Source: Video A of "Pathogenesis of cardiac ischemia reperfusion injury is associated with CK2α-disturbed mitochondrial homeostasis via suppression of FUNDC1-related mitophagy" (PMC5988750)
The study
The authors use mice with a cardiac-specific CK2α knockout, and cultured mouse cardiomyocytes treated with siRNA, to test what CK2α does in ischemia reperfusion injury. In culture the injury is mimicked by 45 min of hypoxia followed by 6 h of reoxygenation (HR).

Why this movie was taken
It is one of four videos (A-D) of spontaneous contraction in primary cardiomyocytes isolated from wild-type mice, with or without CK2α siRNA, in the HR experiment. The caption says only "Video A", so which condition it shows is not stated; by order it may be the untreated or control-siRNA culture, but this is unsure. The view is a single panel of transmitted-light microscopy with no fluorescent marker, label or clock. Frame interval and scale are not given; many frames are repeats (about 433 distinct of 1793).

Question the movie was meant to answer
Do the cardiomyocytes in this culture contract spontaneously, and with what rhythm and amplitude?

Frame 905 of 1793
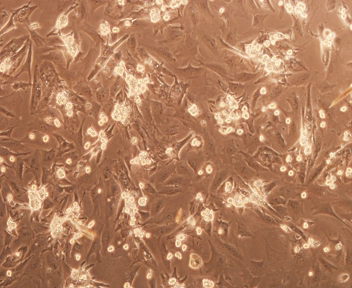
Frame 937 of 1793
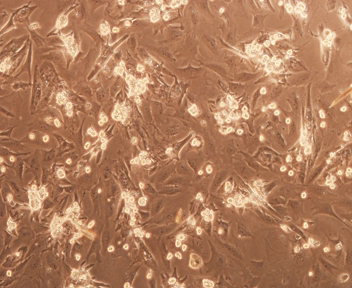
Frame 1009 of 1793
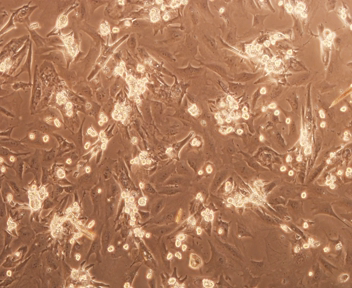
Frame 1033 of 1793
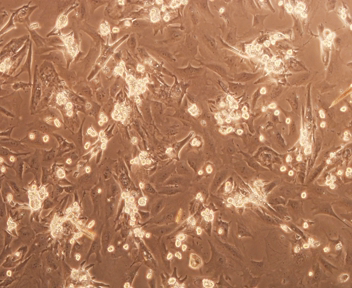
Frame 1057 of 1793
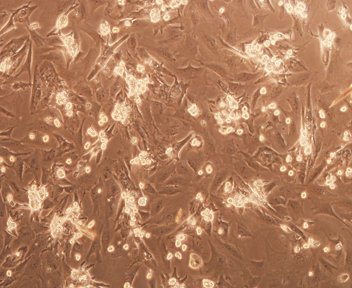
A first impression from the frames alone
The one long pause is about 1.4 cycles, which suggests a reset or slowed pacemaker rather than a simply dropped beat. Seen: shared beats start near frames 811 and 913, an interval of about 102 frames against a mean of about 75, and the kymograph of the small spiky cluster shows the same wide gap. A regular pacemaker with one blocked impulse should leave a gap near two cycles (about 150 frames), and this gap is much shorter. The earlier tracking has the large cluster moving about 10 frames before the rest, so its own interval was probably about 92 frames, with a further delay before the network followed. Inference: the pacemaker slowed, or a local discharge after the beat near frame 811 reset it or left tissue refractory, and excitation then crossed a slow bridge. This sharpens the 'failed spread' option in the notes.

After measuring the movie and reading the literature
One long pause in beating heart cell culture
A sheet of cultured mouse heart cells that beats about every 75 frames once waits about 91-102 frames; the wait is real and shorter than two full beats, but the film cannot tell whether the pacemaker was late, was reset, or briefly failed to drive its neighbours.

What cannot be tested comes first: the film shows movement, not voltage or calcium, at steps of about six frames, and it contains one event. The cause of the pause is open.

What is seen is sound. The clusters beat together 23 times, a mean of 75 frames apart. One of the 22 intervals is 102 frames; the others are 66-83. The following interval is normal, and the next beats sit about half a cycle off the earlier grid, phase 0.48 and 0.49. Later phases drift, so this is not long-term memory.

The file repeats frames, so I checked the clock. A 12-frame hold ends at the post-pause beat, which leaves a pause of about 91-102 frames, about 1.2-1.4 cycles. In picture updates the long cycle is still the longest at all six thresholds, but by only one to three updates. The same check exposes a false double gap in Video C.

The proposed mechanisms were not upheld. The large spiky cluster is the earliest site in 2 of 23 beats and was late at the beat before the pause. It did move first before the post-pause beat, in two pieces at 886 and 901, with the network following by 913. That fits slow exit from a local site, yet its early movement was no larger than in seven other beats. The predicted twitch 20-35 frames after the beat was a rise in one of 22 clusters, ordinary for this movie, and early twitches do not predict a long interval. My own preference for a shifting pacemaker also lost support: change in activation order is unrelated to interval (rho 0.03).

Video D has one clean similar pause, 105 against 81 frames, in 1 of its 20 intervals; Videos B and C give none that can be trusted. I favour occasional late firing in a multi-site culture (about 50%, inferred) over slow or failed exit (22%) and reset (10%). A gap below two cycles argues against one blocked impulse from a strictly regular driver, but not against block with variable delay.

The source paper reports only that rhythm and amplitude were sustained after CK2a loss. None of its six figures plots these cultures' beating. Pauses and switching origins are already described in murine cultures (PMC9541716), and pauses were counted by video in rat monolayers (PMC4452796). This is a small, real, ordinary irregularity, with no comparison between conditions because the videos are unlabelled.

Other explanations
(1) Brief local exit failure or slow exit, about 22%. For: small local movements at +67 frames (top-middle and a small left cluster) and +76 (spiky cluster), near the expected cycle; the spiky cluster was earliest before the delayed beat, network only by about +91 to +102. Against: non-spreading local twitches are common, the spiky cluster's early movement is no larger than in 7 other beats, and it is earliest in only 2 of 23. A regular blocked driver predicts about 150 frames; a shorter gap needs variable exit delay (Wenckebach-like), whose usual prior shortening is absent.
(2) Reset by a local premature discharge, about 10%. For: a left cluster (L2) and others twitch at +37 to +55; early stimuli can lengthen a pacemaker cycle. Against: twitch counts in either window do not predict interval, and the sign is negative.
(3) Recording stall stretching the file clock, about 5% as full cause. Against: update counts. It leaves about 10 frames of uncertainty.
(4) External disturbance, about 3%: no field shift in the change maps.
Remaining 10%: undetermined, including a driver outside the field.

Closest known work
Nearest: PMC9541716 (passages opened): murine ventricular cultures on electrode arrays; irregular intervals with 'longer pauses', frequent switching of the site of origin, and longer intervals associated with larger changes of pattern. Same: pauses and changing sites. Differs: 15-min electrical recordings, no reperfusion model, no test of one pause against whole cycles in the passages read; its interval-pattern association is not seen here (rho 0.03).
PMC4452796 (passages opened): neonatal rat monolayers; pauses (>3 s) counted from video and several activation sites seen. Differs: rat, substrate study.
PMC12900431 (passages opened): phase resetting of human stem-cell-derived spheroids; early stimuli prolong the cycle or do little. Differs: imposed stimuli.
PMC8178324 (passages opened): mouse primary and human clusters with slow, variable beating. Differs: no pause analysis.
PMC5684290 (abstract in search only): stable rather than fast cells set network rhythm.
Left as new: only that this particular unlabelled movie holds one such pause.

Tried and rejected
Spiky cluster as constant driver: leads by >=8 frames in 9 of 23 beats, earliest in 2 of 23, late before the pause. Twitch-reset link: no positive relation in either window. Change of leading site as cause: rho 0.03. Pure repeated-frame artefact: rejected by update counts. Two-cycle gap in Video C: held frames hide a beat. Stronger post-pause beat: peak 1.03 at 911 but also 1.03 at 371. A steady 75-frame driver through the pause: none seen; the one independent cluster (dim, right centre) is too irregular. Interval memory: serial correlation 0.07.

